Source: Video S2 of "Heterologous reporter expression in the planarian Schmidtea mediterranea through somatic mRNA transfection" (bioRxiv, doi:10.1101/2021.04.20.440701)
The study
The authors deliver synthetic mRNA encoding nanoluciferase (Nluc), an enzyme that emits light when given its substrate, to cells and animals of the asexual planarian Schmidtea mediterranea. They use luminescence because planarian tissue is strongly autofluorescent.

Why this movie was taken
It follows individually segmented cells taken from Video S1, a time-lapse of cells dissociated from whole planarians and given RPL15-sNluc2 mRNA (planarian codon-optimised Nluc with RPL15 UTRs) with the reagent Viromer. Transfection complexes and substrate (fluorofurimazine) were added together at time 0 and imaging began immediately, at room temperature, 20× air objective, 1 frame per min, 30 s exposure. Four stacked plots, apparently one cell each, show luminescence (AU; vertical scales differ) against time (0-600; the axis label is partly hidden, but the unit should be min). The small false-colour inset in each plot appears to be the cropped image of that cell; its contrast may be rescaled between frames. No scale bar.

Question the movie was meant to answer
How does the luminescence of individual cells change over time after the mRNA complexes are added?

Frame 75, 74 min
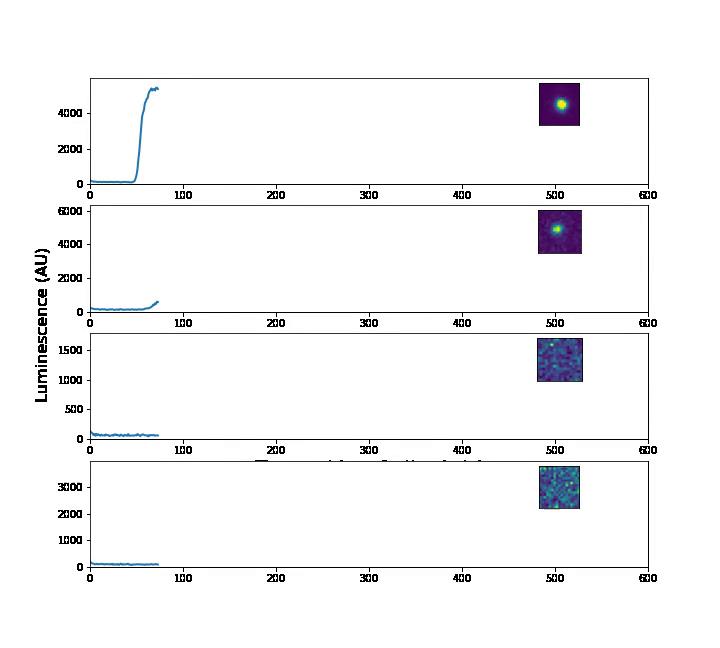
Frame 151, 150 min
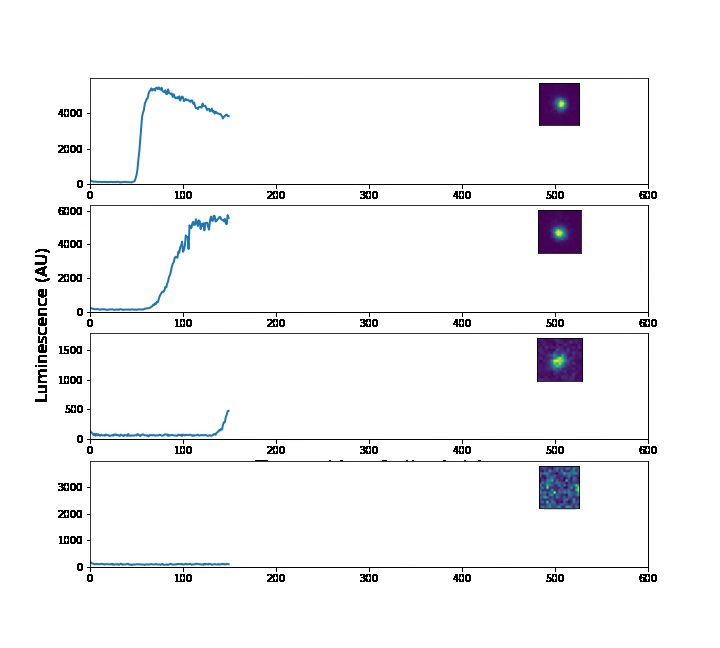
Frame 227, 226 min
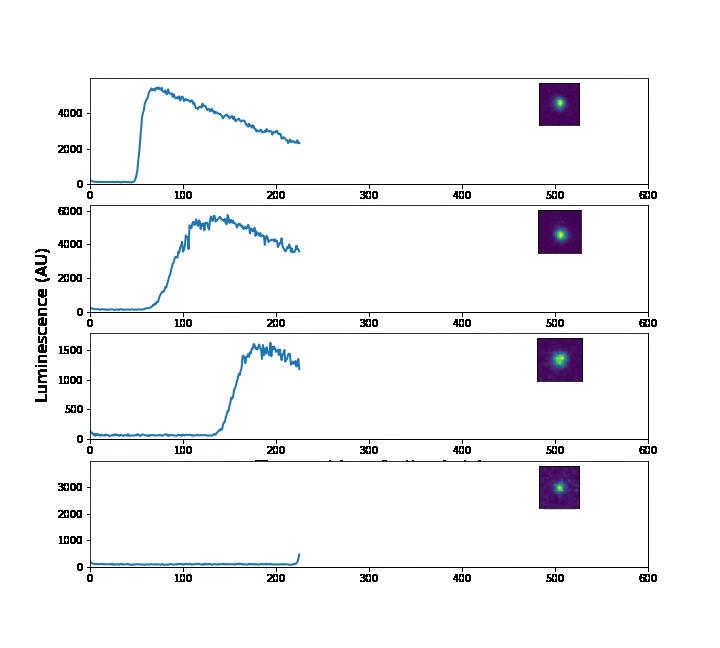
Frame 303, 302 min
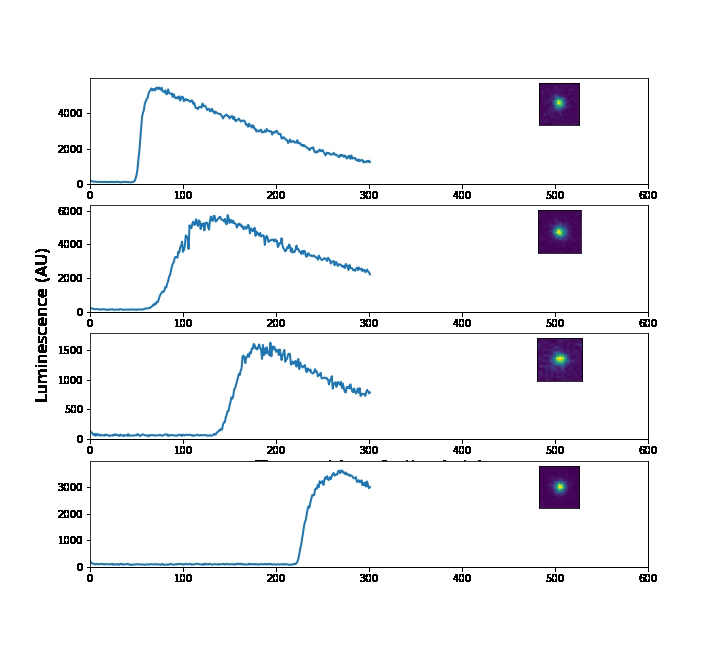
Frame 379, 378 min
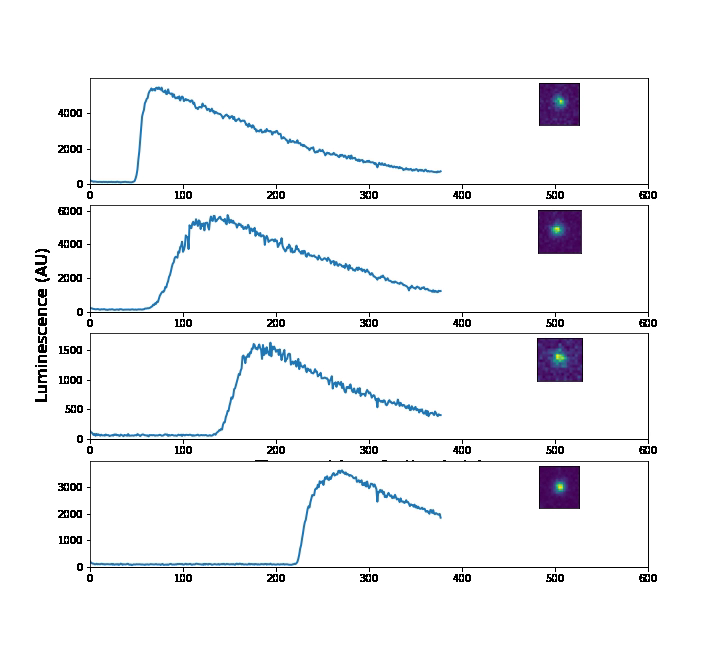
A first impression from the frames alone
Fractional loss of light tracks each cell's own age since onset better than clock time, and does not depend on brightness. Using the values read in the notes and subtracting baselines, all four cells lose about 0.63-0.70% per minute in the window roughly 80-180 min after their own onset. That window falls at different clock times: about 150-226 min for cells 1 and 2, 226-302 min for cell 3 and 302-378 min for cell 4. At the same clock interval of 302-378 min, the three older cells lose about 0.9% and the youngest about 0.65%. Cell 3 peaks at less than a third of cells 1 and 2 yet loses a similar fraction. A well-wide fall in substrate should align cells by clock time, and self-depletion of substrate should hit bright cells hardest. The pattern therefore favours a programme started by delivery or expression in each cell, such as fading translation over a first-order enzyme loss or inactivation per turnover. The later age windows spread more widely (about 0.65-0.93%), and there are only four cells.

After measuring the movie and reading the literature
Planarian cells' light fades regardless of switch-on time
In one recording, 100 of 111 planarian cells carrying a light-making enzyme dimmed by 0.5-1.5% per minute after their peak, and neither brightness, the cell's own age since switch-on nor clock time usefully predicted how fast.

Planarian cells given luciferase mRNA switch on at scattered times, peak about 50 min later and dim. The first reader proposed that fractional loss follows each cell's age rather than clock time, and ignores brightness. The brightness half broadly holds in this recording; the age half does not.

The tests that would reveal a cause (varied substrate delay, blocked translation, enzyme measured in the same cells) do not exist in these movies. What follows describes one field of one well.

In the four digitised traces the clock comparison is right: at 300-375 min the older cells lose 0.86-0.94 %/min and the youngest 0.60. The age match is looser than stated, 0.58-0.81.

Four cells cannot separate age from clock, so I measured the parent recording, Video S1, where all four were recovered and intensities agree when unclipped. Of 111 fitted cells, 100 fade at 0.5-1.5 %/min. Compared at the same clock time, younger cells do not fade more slowly (39-73 cells per interval, no significant correlation with onset); at the same age, clock time adds nothing detectable (58-71 cells). Timing the fall from 0.8 to 0.4 of peak in 60 never-clipped cells agrees. Simulated age or clock laws would have shown. Random sets of four bright cells favour age 45% of the time.

Some results cut against a simple picture. Only 66 of 111 cells keep their rate within 1.5-fold between halves; dim cells slow down, and the four plotted cells and some bright ones speed up. One baseline choice gives a small clock effect, and amplitude effects appear with opposite signs in two analyses. A constant rate is therefore an approximation.

It argues against each cell exhausting its own substrate. It does not exclude exponential substrate decline in the well, which also gives one rate at every age; the reader's argument missed this. Late cells peak dimmer, as shared loss predicts, but less steeply than if it were the only cause.

Without substrate, 2.7% of cells can still make light at 24 h, although the paper's own fit leaves 0.16% of switch-ons after 10 h. This hints that substrate exposure drives the loss, but late transfections, which the authors saw, or continued translation could refill the pool. The authors' rescue test (Fig S9) was read after 5 min, while 40 min is allowed for entry elsewhere.

The paper already says dimming occurs 'regardless of the transfection time'. The added rate, counts and brightness test are modest, and the mechanism is open.

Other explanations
1. Age programme per cell (first reader). For: the four traces. Against: no negative onset correlation at matched clock in N=39-73 cells; age coefficient of wrong sign in 115 cells; four-cell draws at chance. About 0.05. A small effect in bright cells, whose early windows are clipped, is not excluded.
2. Well-wide exponential substrate loss alone. For: common rate, dimmer late peaks, some S9 cells recover. Against: peak slope shallower than predicted; most cells reported unrescued. That reading came 5 min after FFz, though elsewhere 40 min is allowed for entry. About 0.2 alone, 0.5 as a contributor.
3. Self-depletion by each cell. Against: no consistent amplitude effect in 59-73 cells at matched clock. Below 0.05.
4. Substrate-dependent enzyme inactivation. For: persistence without substrate, unrescued cells. Against: no direct test. About 0.3.
5. Leak, secretion or rapid turnover. For: unrescued cells; viability falls from about 70% to 22% by 24 h (Fig 2F). Against: persistence without substrate, unless refilled. About 0.25.
6. The tail reports mRNA decay while enzyme loss sets the rise: the two constants are interchangeable (PMC6288153). Not excluded.
7. Baseline or noise: alters late values and dim cells; contributes to scatter.

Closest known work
Nearest: the source preprint (opened), which already states that cells dim regardless of transfection time and plots these four. Left as new: the rate, its spread, and the counted absence of age, clock and brightness dependence in about 115 cells.
PMC6288153 (opened, passages): single-cell mRNA transfection, protein loss fitted by a simple exponential after translation block; mRNA and protein rates interchangeable. Same frame; fluorescent protein, no substrate.
PMC6721044 (opened, passages): NanoLuc light decays in solution and cells, ascribed to substrate depletion, to background in about 30 min in cells. Same phenomenon, faster, no switch-on times.
PMC10687086 (opened, passages): NanoLuc mechanism, minimal product inhibition with furimazine; no turnover-linked inactivation in passages found.
PMC13563047 (opened, passages): planarian plasmid NanoLuc, low and transient over days; no single-cell dimming in passages read.
PMC4169511 (listing only, not opened): model of mRNA lipoplex delivery.

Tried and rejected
Clipped full-aperture windows: excluded. Wing photometry for bright early windows: ratio drifts, secondary only. My first wording, one steady rate per cell: narrowed, because only 66 of 111 cells keep it within 1.5-fold. Cell-specific rates: early and late halves uncorrelated (rho -0.02, N=111), weak in the fixed-fraction test (rho 0.28, p=0.03); not claimed. Field position: no effect (rho -0.02). Video S4: no cell resolution.

